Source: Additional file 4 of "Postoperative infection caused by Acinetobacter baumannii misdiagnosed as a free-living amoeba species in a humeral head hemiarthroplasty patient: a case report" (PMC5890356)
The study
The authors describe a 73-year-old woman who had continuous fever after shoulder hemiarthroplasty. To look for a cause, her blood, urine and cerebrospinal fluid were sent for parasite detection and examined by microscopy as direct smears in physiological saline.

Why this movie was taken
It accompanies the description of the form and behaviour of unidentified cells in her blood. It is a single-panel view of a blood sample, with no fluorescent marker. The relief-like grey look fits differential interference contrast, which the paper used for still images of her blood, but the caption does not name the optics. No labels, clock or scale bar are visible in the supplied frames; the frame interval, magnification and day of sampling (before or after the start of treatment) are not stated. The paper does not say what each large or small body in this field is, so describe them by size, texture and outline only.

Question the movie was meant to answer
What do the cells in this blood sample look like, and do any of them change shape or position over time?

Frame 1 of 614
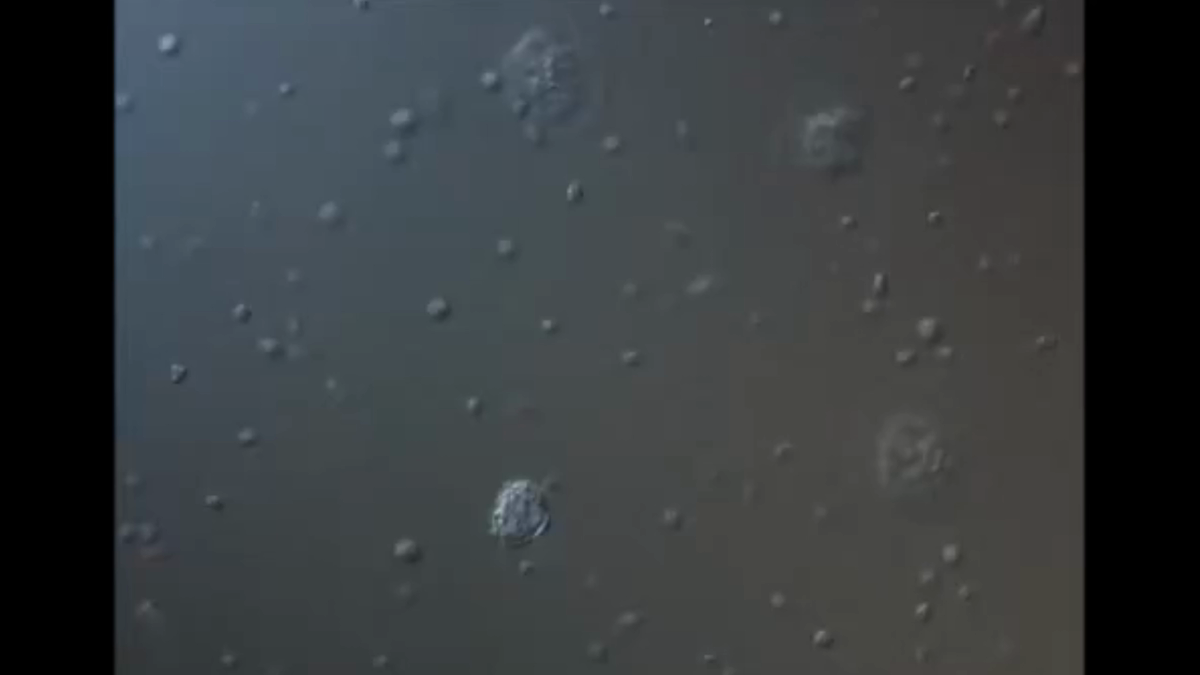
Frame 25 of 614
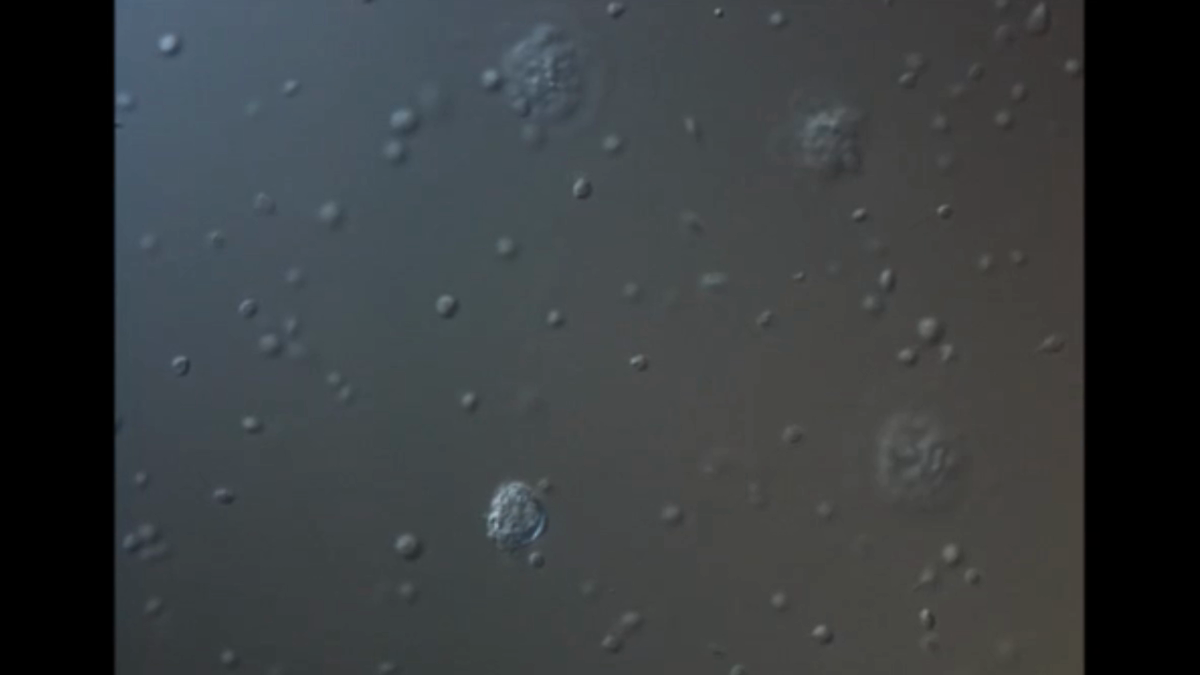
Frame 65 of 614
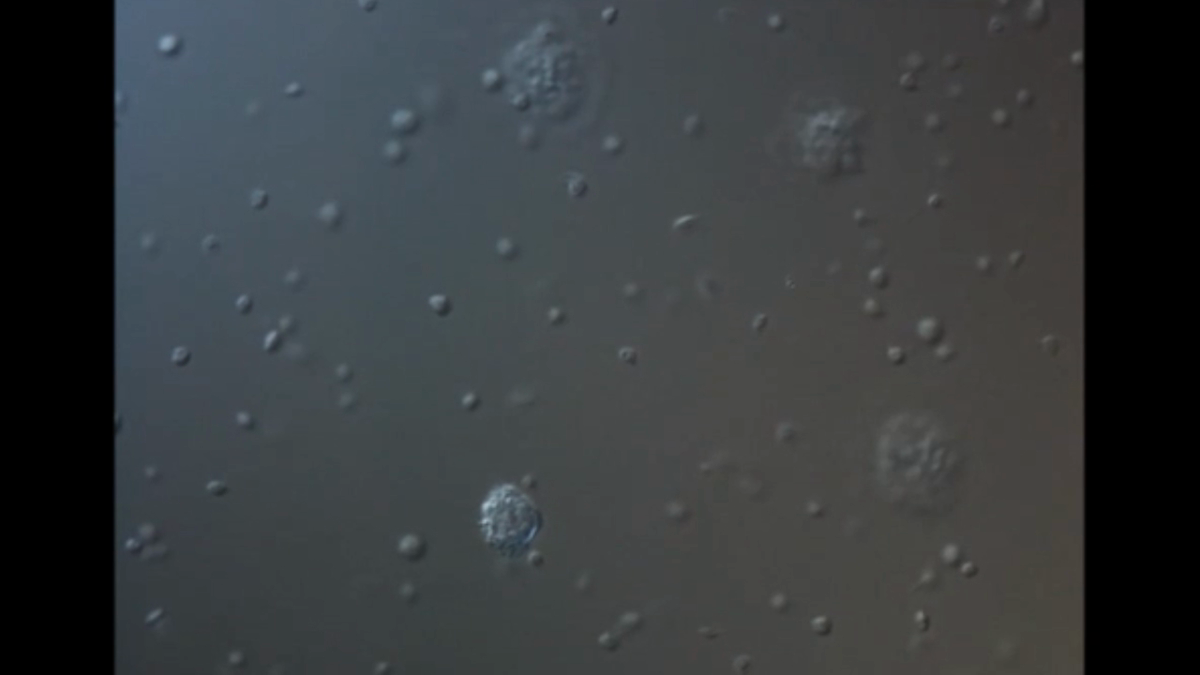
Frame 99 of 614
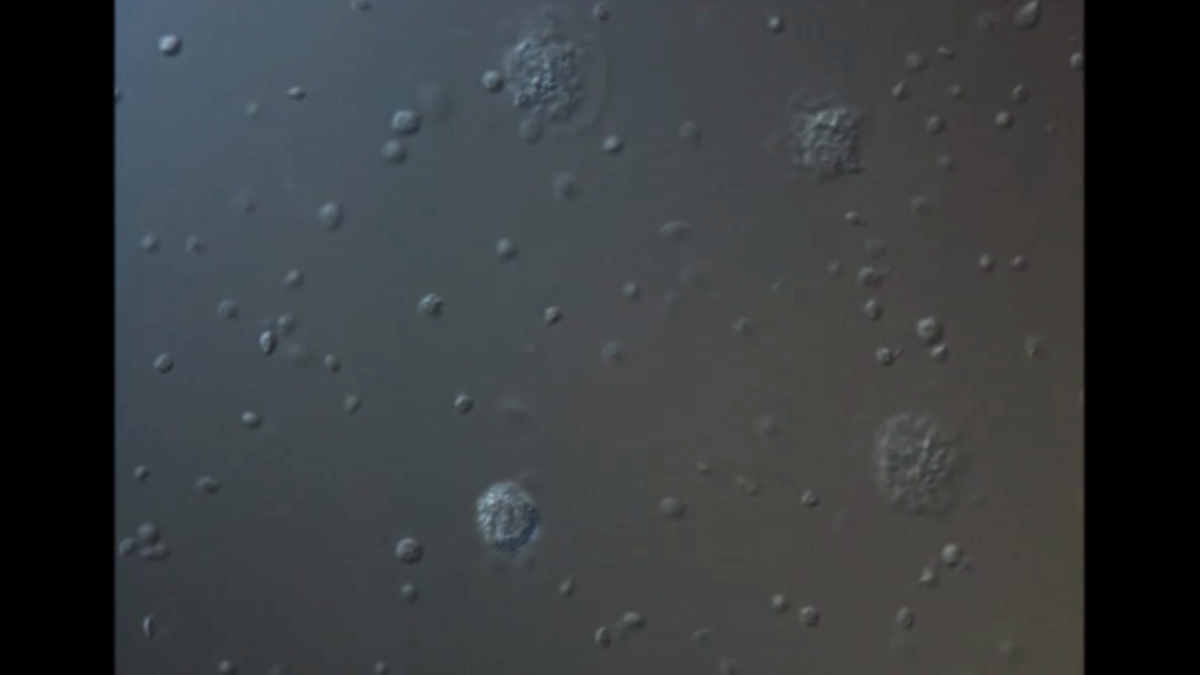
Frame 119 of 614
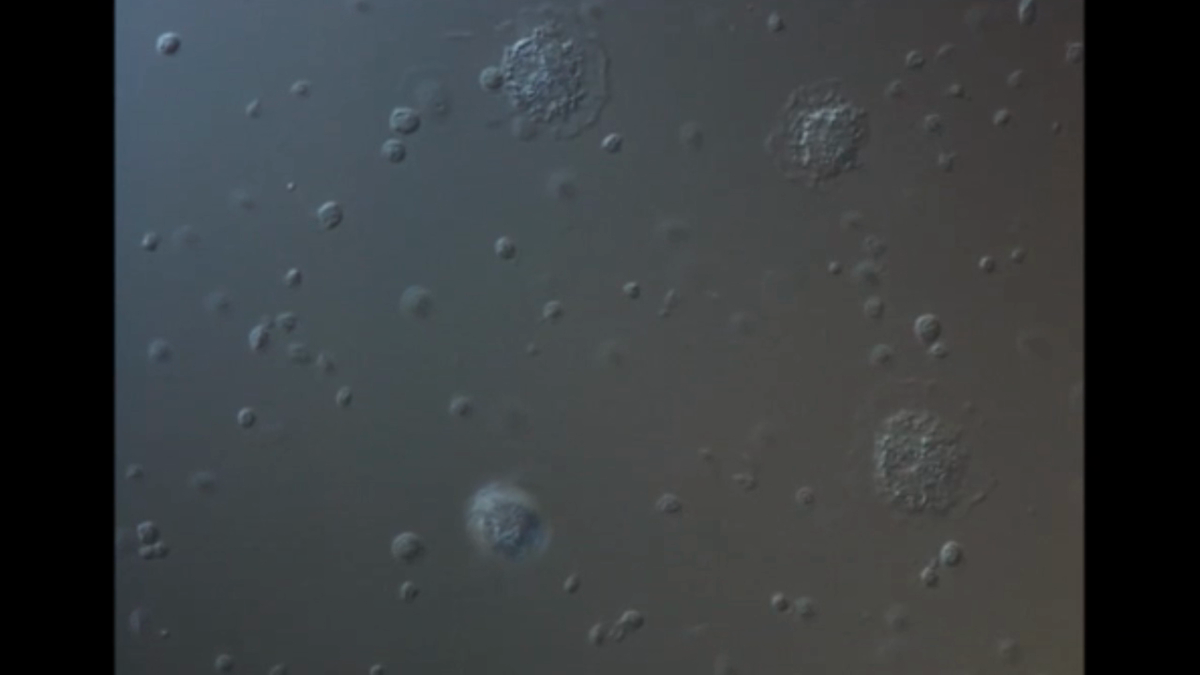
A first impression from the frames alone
The compact cell's granular side faces the way neighbouring bodies drift, and it changes sides after the drift reverses. Seen: while the cell and some small bodies shift one way (about frames 1-143), the cell has a ragged granular side facing that way and a smooth rim on the opposite lower flank. From about 143 to 377 the small body beside it drifts the other way, and the granular lobe bulges to that side (303-333). Near 377-387 the drift turns back, and from 420 a fringe, then a granular lobe, grows on the new downstream flank until about 560. The notes treat flow and reshaping separately and do not test whether they are linked. Inference: weak flow may drag loose membrane and granular cytoplasm downstream of a held part, or roll the cell. Alternatively, a living cell may polarise along shear with the smooth cap as its rear. A passive link would weaken the active-reshaping reading. There are only two or three matches, and focus changes affect the earliest one.

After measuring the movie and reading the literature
A blood cell spreads while nearby particles drift
One white-cell-like blood cell stops moving with its surroundings and pushes out a granular sheet roughly the way the fluid is drifting, but this is measured reliably only once, in one cell, and does not show that the drift causes it.

What is missing comes first: there is no second movie, imposed flow, inhibitor or depth-matched drift, so cause cannot be tested. The first reader proposed that a compact granular cell keeps its granular side facing the drift of nearby bodies and swaps sides after the drift reverses.

The drift is genuine. Stuck bodies barely move, while 169 mobile tracks do. Near the cell they go weakly left, then right, then clearly left; the rightward phase is local, since the whole-field median is about zero.

Of two claimed side changes, one is measured reliably, in one of four large cells. The first is visible but falls in a focus excursion, and my asymmetry measure does not register it. In the second, frames 381-561, a granular fringe grows left. Its direction is the same in 8 of 8 segmentation settings; the outline enlarges in 6 of 8, not at the strictest threshold, and in frame pairs of matched focus. Measured rotation is 0-4 degrees per step, although shading could hide some.

Does the fluid push it? The fringe points within 26-46 degrees of the drift, and two of four uncorrected correlations reach p<0.05. That is some support, but there is effectively one event. In the middle phase my lobe direction depends on the segmentation, so I withdraw it as evidence either way. Against a push, none of the three other large cells, which are stuck down, expands in the same drift, growth nearly stops after frame 501 although drift continues, and earlier the cell and its cap travel together, with no held part to pull against. With the scale bar in Fig 3a and an assumed 25 frames per second, drag is about 0.05 pN and shear about 0.002 dyn/cm2, far below tether forces or shear tested in neutrophils. The frame interval is not stated.

The likeliest account is ordinary. About 9 um for the cell and 2-3 um for small bodies suggest a leukocyte among platelets; this is inference from size. It moves with its surroundings, becomes held and spreads. PMC4052238 describes such spreading on glass as usual for human neutrophils. The source authors reported pseudopodia and slow deformation, and later suggested that the amoeba-like bodies could be blood cells. I found nothing there on drift. What is left as new is a coincidence of side in one cell.

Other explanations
1) Passive drag of loose membrane downstream of a held part (about 10%). For: 381-581 has a held cap and a fringe within 26-46 deg of drift; phase 2 direction is not excluded. Against: 0 of 3 stuck large cells expand downstream; cell and cap translate together in 161-341; growth nearly stops after 501; estimated drag about 0.05 pN if 25 fps. 
2) Rolling or turning (about 10% as main account; plausible for the first change). For: first change coincides with an apparent 15-20 px downward shift at about 119-143. Against for the second: 0-4 deg per step, cap x fixed, area up in 6 of 8 settings. 
3) Active polarisation along the flow (about 5%). For: one direction match. Against: estimated shear far below tested levels; neutrophils on glass are reported to retract pseudopods under shear; Dictyostelium goes upstream at 6-12 dyn/cm2. 
4) Focus, shading or segmentation (about 10% for the second change; about 50% for the first). For: focus excursion 105-127; growth disappears at threshold 5.0. Against for the second: fringe visible across focus, growth in matched-focus pairs, direction stable in 8 of 8 settings.

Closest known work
Nearest opened: PMC4052238 (passages). It states that human neutrophils in static conditions spread, project pseudopods and migrate on glass, and retract pseudopods under shear. Same: one-sided spreading of a leukocyte-like cell. Differs: controlled shear, no drift reversal. Left as new: only a coincidence of lobe side with weak drift, one event. 
PMC5890356 (source, opened): same movie, reports pseudopodia and slow deformation; no link to drift. 
PMC8415421 (opened, passages): Dictyostelium migrates against imposed flow of 6-12 dyn/cm2. 
PMC4928115 (opened, passages): neutrophil slings align with streamlines at 10 dyn/cm2. 
PMC5614560 (search result only): neutrophil-like pseudopods are lamellar and help direction changes.

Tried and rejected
WITHDRAWN after checking: an 84 deg mismatch of lobe and drift in phase 2; the direction depends on segmentation (a check v), so it counts neither for nor against. Whole-field drift as sole measure: hides the local rightward phase. First segmentation merged adherent bodies. Texture-centroid offset is focus-sensitive. First two crops missed the cell. Core rotation may be biased to zero by DIC shading. Searches for leukocytes mistaken for amoebae and flow-reversal polarity gave no usable precedent; this is not proof of absence.

